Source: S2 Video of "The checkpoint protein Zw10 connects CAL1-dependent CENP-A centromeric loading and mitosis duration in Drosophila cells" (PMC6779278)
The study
CENP-A is the histone H3 variant that marks centromeres, and CAL1 is its dedicated loading chaperone in flies. In cultured Drosophila S2 cells, the authors change the levels of CAL1, CENP-A and checkpoint proteins and examine CENP-A loading and mitosis.

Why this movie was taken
It is the CAL1-overexpression condition, paired with a movie of non-induced cells. Cells express SNAP-CENP-A, mCherry-tubulin and copper-inducible CAL1-V5, induced for 24 h with 100 µM CuSO4. SNAP-CENP-A already present was blocked with a non-fluorescent ligand; 0.5 µM SNAP-640 dye was then left in the medium, so only newly made SNAP-CENP-A should be labelled. Red appears to be the SNAP dye and grey the tubulin (colours inferred from the frames). The dye can also form aggregates, so not every red spot is CENP-A. Single panel, widefield DeltaVision microscope, 60X, 25°C, one frame per 15 min; printed clock 75 to 690 min, part of a 16 h recording. Scale bar 5 µm.

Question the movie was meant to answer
Does newly made CENP-A appear at centromeres in a cell with extra CAL1, and if so, when relative to the cell's division?

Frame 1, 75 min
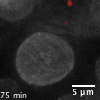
This is a cultured fly S2 cell that must keep its centromeres marked from one generation to the next. CENP-A replaces histone H3 in centromeric nucleosomes and provides the foundation for the kinetochore. DNA replication shares existing CENP-A between sister chromatids, so each cycle new CENP-A must be added. CAL1 binds new CENP-A with H4 and delivers it to centromeres, where CENP-C helps recruit it. The reported loading time differs between fly cells: in S2 cells new CENP-A first appears in metaphase, and about 2% of interphase cells carry label an hour after a block (PMC3093364), whereas larval brain cells load from late telophase into G1 (PMC3531500). Extra CAL1 tests whether chaperone supply limits the amount or timing of loading. Because older SNAP-CENP-A was blocked, dye that builds up in nuclear foci would report protein made since the block, while tubulin shows the cell-cycle stage.

The central cell is most likely in interphase: its mCherry-tubulin forms a faint, fine meshwork, slightly stronger near the cortex, with no spindle or clear asters. Tubulin alone cannot separate G1, S and G2, and the nucleus is not clearly outlined. No SNAP foci are detectable in this cell, so any new CENP-A at its centromeres is still below detection. The two dye spots lie outside it; they may be aggregates or belong to a faint neighbouring cell, and cannot be counted as its loading.

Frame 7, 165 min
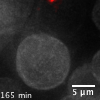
The cell stays in interphase for these 90 minutes, and its centromeres gain no detectable new CENP-A. Its mCherry-tubulin remains a fine meshwork with a brighter cortical rim. No persistent asters or spindle form, and the cell's modest changes in outline come and go, so they do not amount to mitotic rounding.

Extra CAL1 has therefore not produced visible loading here yet. Loading may be waiting for a later cell-cycle stage, but the cell may also have made too little SNAP-CENP-A since the block, or its labelled pool may still be too dilute to form visible foci. One negative interval cannot separate these.

The dye spots outside the cell shift by micrometres between time points and change their spacing, mostly where no tubulin outlines a cell. That makes the earlier aggregate reading more likely than centromeres in a neighbour, although a faint, out-of-focus cell cannot be excluded.

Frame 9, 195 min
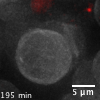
The cell still appears to be in interphase, and its centromeres still show no new CENP-A. Its outline becomes more evenly circular by 180 min, but its size barely changes and its tubulin stays in a meshwork and cortical rim. S2 cells attach loosely and are often round, so this alone does not signal mitotic entry. A short tubulin streak near the cortex at 195 min is probably a microtubule bundle. A centrosome starting to nucleate more microtubules is possible, but no paired asters support that.

By 195 min a thin, tubulin-containing sheet appears along one side of the cell. The cell may have spread a lamella, or a neighbour may have slid against it; the images cannot tell which.

Outside the cell, the compact dye spot, if it is the same particle, moves about 8.5 µm in these 30 minutes, most of it in the last 15, and a diffuse patch several micrometres wide appears within 15 minutes. Drifting, out-of-focus aggregates explain both better than sudden CENP-A synthesis, though a neighbour's nucleus is not excluded for the patch.

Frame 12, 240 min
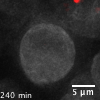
The cell remains in interphase through 240 min, with no clear new CENP-A at its centromeres. Its mCherry-tubulin still forms a meshwork and cortical rim, without paired asters or a spindle. The cortical streak seen at 195 min is gone by 210 min, which favours a passing microtubule bundle over a centrosome maturing for mitosis. At 240 min the cell is slightly longer and its tubulin is weaker across one half, probably where the nucleus excludes microtubules. A barely visible dye speck lies in that zone, but one speck in one frame, near background, does not establish loading.

The sheet beside the cell is lost by 210 min, and a fainter margin shows at 225 min. By 240 min tubulin strands fill a separate body nearby, so a moving neighbour now seems the likelier source, though a brief lamella is possible. Outside the cell, the diffuse dye patch fades and the bright spots keep moving, as drifting aggregates would.

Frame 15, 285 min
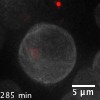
The cell is still in interphase, but a little labelled SNAP-CENP-A may now be collecting in its nucleus. The tubulin-poor zone, probably the nucleus, becomes clearer, and the faint dye speck noted at 240 min is found there at every time point through 285 min, shifting by about 1 µm or less each time. Barely above background through 255 min, it strengthens at 270 and 285 min to roughly three times its first height. That persistence makes my earlier caution about a single-frame speck too strong: it could be a centromere, or cluster of centromeres, receiving new CENP-A before mitosis. It is still faint, and a change of focus could also brighten it, so loading is not established.

A larger dye patch appears at 270 min beside this zone and grows to about 2–3 µm by 285 min. Its ragged, diffuse form and position at the zone's edge fit dye taken up by the cell, or an out-of-focus aggregate over it, better than centromeric foci; soluble or misplaced SNAP-CENP-A is possible.

Microtubules form a stronger cortical rim and passing bright patches, but no paired asters. The strand-filled body nearby is gone by 255 min, supporting a mobile neighbour.

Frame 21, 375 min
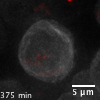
The cell is still in interphase and is now probably adding new SNAP-CENP-A to centromeres before any division we have seen. The main nuclear speck persists, stays within the tubulin-poor zone and brightens about 2.5-fold from 285 to 360 min; a second, fainter one accompanies it from 330 to 360 min. It wanders by up to about 1.5 µm between time points, as a centromere cluster in a turning nucleus could. By 375 min two or three stronger foci lie about 1–2 µm apart near the edge of that zone, and their summed dye is about three times that at 360 min. So large a step in 15 minutes probably reflects nuclear rotation or focus bringing more centromeres into view, rather than a burst of loading. Fly centromeres often cluster in interphase, so a few foci are plausible. The brightest overlap the diffuse dye, however, and their link to the earlier specks is uncertain, so some could be aggregates. Whether extra CAL1 causes this needs the control, and tubulin cannot distinguish late G1 from G2.

The diffuse dye stays inside the cell and shifts around the outside of the nuclear zone, often as an arc. That favours cytoplasmic dye, perhaps in endosomes or lysosomes, over the drifting overlying aggregate I allowed earlier.

A bright cortical microtubule bundle appears at 375 min, without paired asters or a spindle to indicate mitotic entry.

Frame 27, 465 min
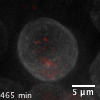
The interphase cell now shows stronger evidence of placing newly made SNAP-CENP-A at its centromeres, before any division in this movie. Compact foci recur in or beside the tubulin-poor nuclear zone at every time point. About four are visible at 435 and 450 min, then two bright and one or two faint ones at 465 min. They are now clearly separated from the diffuse dye, which weakens my concern at 375 min that the brightest were aggregates.

The foci also strengthen overall. The brightest holds steady from 375 to 435 min and is about 1.4 to 1.5 times brighter at 450 and 465 min, and the summed dye in foci ends about 1.6 times higher than at 375 min. The sum halves at 405 min, when only one clear focus is in view, so nuclear rotation and focus change what is seen. The trend fits continuing loading, but no loading rate or centromere count can be read from it.

The diffuse dye, still outside the nuclear zone, shifts along the cell periphery and spreads inward by 465 min, consistent with moving endosomes or lysosomes.

The cortical bundle is lost by 390 min, and no paired asters or spindle form. G2 is plausible after this long interphase, but G1 or S remains possible, and the role of extra CAL1 still needs the control.

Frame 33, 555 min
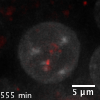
The cell now enters mitosis with labelled SNAP-CENP-A foci already in its nucleus. Its cortical microtubule rim weakens and is largely lost by 540 min, when one bright tubulin aster and weaker patches appear; by 555 min three asters and a smaller fourth patch surround the foci. Centrosomes are probably nucleating more microtubules as mitotic kinases activate. Extra centrosomes could explain more than two asters and can later cluster into a bipolar spindle; none has formed here yet.

The foci stay compact in the tubulin-poor nucleus and keep brightening before the asters: the brightest is nearly twice as strong at 510 min as at 465 min, and the summed dye about 1.3 times. They then spread into about five or six by 555 min, probably as centromeres uncluster and chromosomes condense. A short tubulin streak reaches the brightest focus at 540 min, and at 555 min the small tubulin patch lies beside it. That could be early microtubule contact, but this focus, next to diffuse dye, could include an aggregate.

Mitotic entry makes G2 the likely stage for the foci seen since about 435 min, so G1 now looks unlikely. That is earlier than the metaphase loading reported for S2 cells (PMC3093364), although G2 loading had also been reported in fly Kc167 cells (cited there). It fits extra CAL1 permitting premature loading, though only the control can show this.

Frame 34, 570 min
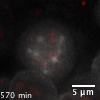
The cell has probably moved from prophase into prometaphase, with its chromosomes now meeting microtubules from several poles. The formerly tubulin-poor centre is filled with hazy mCherry-tubulin, as expected once the nuclear envelope becomes permeable and tubulin enters the spindle region. Five or six tubulin patches surround it, up from four, some joined by faint strands. Extra centrosomes or split, acentrosomal poles could produce these, and they have not yet clustered into two.

The SNAP-CENP-A foci are dimmer and more scattered, several forming a loose, bent row next to the brightest aster. Kinetochores are probably being captured and pulled about, but this is not a metaphase plate. The fading need not mean that CENP-A is lost: the cell's edge also blurs, so it has probably shifted in focus. The brightest focus at 555 min has no equally bright successor, leaving its identity open. A diffuse dye patch lies away from the row and is probably not centromeric.

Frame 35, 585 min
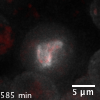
The cell is now building a dense but irregular spindle, and its centromeres are probably engaged by spindle microtubules. The scattered tubulin patches, spread over nearly 8 µm at 570 min, have been replaced by a brighter array about 5.5–6 µm across, with thick bundles converging at one broad end and diverging into two arms. Motors such as Ncd (kinesin-14) are probably drawing poles together while microtubules nucleate and bundle around chromosomes. Three poles may remain, although a tilted bipolar spindle could look similar.

The SNAP-CENP-A foci are clearer again and follow the bundles in two bent rows, as kinetochores on microtubule fibres would. This supports their centromeric identity and my earlier view that their fading did not mean CENP-A loss. Some foci merge, so new loading cannot be judged. There is no single metaphase plate; the two rows could suggest early anaphase, but their uneven shape and the lack of clear poleward separation favour prometaphase.

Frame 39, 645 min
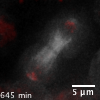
The cell finishes bipolar chromosome segregation, and both future daughters inherit SNAP-CENP-A that was mostly loaded before mitosis. From 600 to 630 min the irregular array rounds into a compact disc about 6 µm wide, with a dozen or more foci scattered across it. This is probably a bipolar spindle and its chromosome plate seen nearly end-on, so the extra poles have probably clustered. By 645 min the centromeres form two groups 13–14 µm apart, passing through anaphase within 15 minutes, presumably after checkpoint release and separase cutting cohesin.

Between them, tubulin forms a thick central spindle with a dark midzone gap, probably the crowded antiparallel overlap, and the cell narrows there, consistent with telophase and early cytokinesis. The two groups share the dye roughly evenly, about 43 to 57, which is strong evidence that the foci are centromeres.

The groups look brighter than the foci in the disc, but together they hold no more dye than the disc did. Tighter packing is therefore enough to explain the brightening, and it gives no sign of a large loading step at anaphase. A few faint specks trail one group toward the central spindle, perhaps lagging centromeres; chromosomes briefly attached to several poles would be prone to that.

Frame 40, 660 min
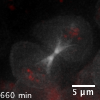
The cell is now completing furrow ingression, splitting into two daughters that remain joined by a microtubule bridge. The broad central spindle at 645 min has been squeezed within 15 minutes into a narrow bundle, with two bright tubulin knots about 2 µm apart flanking a dimmer link and microtubules fanning into each daughter. RhoA-driven actomyosin contraction has probably compacted the antiparallel microtubules into an early midbody. The link is unbroken, so abscission is not shown.

The centromere groups stay about 13 µm apart, but each loosens from a tight cluster into separate foci spread over roughly 3–4 µm. Chromosomes are probably decondensing as nuclei re-form, although no nuclear envelope is visible. No foci lie in the bridge. Two faint specks, about a third as bright as the main foci, still lie on the bridge side of the group they trailed, within about 3 µm of it; they could be late centromeres or stray dye.

The SNAP-CENP-A foci do not clearly brighten as the cell leaves mitosis: one group gains and the other barely changes, so the frame adds no firm evidence for new loading then; focus and spreading could hide a small gain.

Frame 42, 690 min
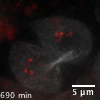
The two daughters are entering early G1, rebuilding nuclei that carry SNAP-CENP-A foci, most of it loaded before division. In one daughter, a tubulin-poor zone appears by 675 min and is about 4 µm wide by 690 min, probably a nucleus that again excludes tubulin as its envelope reseals and it expands. Most centromeres lie along its side away from the bridge, and the sister's brightest foci are similarly placed. This fits the Rabl arrangement, left when centromeres lead chromosomes poleward in anaphase. Faint specks stay on the sister's bridge side, one near the base of the bridge; a lagging centromere or stray dye could explain it.

The bridge's paired knots fade, and its microtubules shrink to a tapered brush mainly in one daughter, probably through depolymerization. Faint tubulin still reaches the other daughter, so abscission is not shown. The centromere groups move from about 13 to 10 µm apart as the daughters reposition.

The foci become fewer and brighter. Their summed dye rises only about 12% from 660 min and stays close to the highest seen in the metaphase disc, so clustering and focus explain most of the brightening. A small early G1 addition is not excluded. Loading before mitosis remains the stronger finding; crediting extra CAL1 needs the control.

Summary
Centromeres keep their identity because CAL1 delivers new CENP-A each cell cycle, replacing what replication divides between sister chromatids. This S2 cell remains in interphase from 75 to about 525 min, with a microtubule meshwork and no spindle. A SNAP-CENP-A speck near background appears in its nuclear zone from 240 min and brightens. Compact foci recur from 375 min, are convincing by 435–465 min and strengthen until 510 min. Asters appear at 540 min. Tubulin fills the former nuclear region by 570 min, probably after the envelope becomes permeable. A multipolar array becomes an irregular spindle at 585 min, where foci follow microtubule bundles, then a compact disc at 600–630 min, probably a bipolar spindle seen nearly end-on. By 645 min the foci have separated into two groups sharing the dye roughly evenly. Furrowing narrows the central spindle to a bridge by 660 min. By 690 min both daughters carry foci, and one shows a re-forming nucleus, consistent with early G1.

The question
Yes, for this cell. New SNAP-CENP-A appears at centromeres before division: convincingly at 435–465 min, about 75–105 min before asters, and possibly from 240 min. Mitotic entry at 540–555 min makes G2 likely for the convincing foci. Their association with spindle fibres at 585 min and segregation at 645 min support centromeric identity. Total dye in the foci after division does not exceed that in the metaphase disc, so no clear loading is added at mitotic exit, though a small gain could be missed. In the paired non-induced cell (S1 Video), no comparable nuclear foci recur before its asters at 465–480 min, only larger dye bodies, scattered faint specks and specks fixed in the image; grouped foci become clear in its daughters from about 525 min, just after division. In other work S2 cells first show new CENP-A in metaphase (PMC3093364). The contrast fits extra CAL1 advancing loading into G2, but it is one cell per condition, brightness is not matched between the movies, and the first loading time is limited by focus, dye uptake and detection. Label from incomplete blocking is not excluded.

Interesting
1. The cell forms several tubulin-rich poles (540–570 min), yet divides in two. Extra centrosomes probably cluster, although split or acentrosomal poles are possible. I am confident of multiple poles, less so of their origin. A CAL1-induced cell in S4 Video has two asters, so multiple poles are not a constant effect of extra CAL1. Centriole and pericentriolar markers, with Ncd depletion, would test this.

2. The cell takes about 90–120 min from first asters to separated centromeres, against 30–60 min in the non-induced S1 cell. Pole clustering or late kinetochore attachment probably holds the checkpoint. Extra CAL1 alone looks less likely: with asters already present at time zero, chromosomes separate by 24 min in the induced S4 cell and 30 min in the non-induced S3 cell. Confidence is moderate at best, with single cells. Faster imaging of Mad2 or BubR1 and pole number, with and without induction, would separate these.

3. Centromeres stay grouped away from the bridge in the new nuclei (690 min), probably by Rabl organization (moderate confidence). A faint speck in one daughter stays near the bridge and could be a lagging centromere from a merotelic attachment made while the spindle was multipolar, or stray dye (low confidence). Lamin, telomere and histone markers in 3D, followed through abscission, would test both.

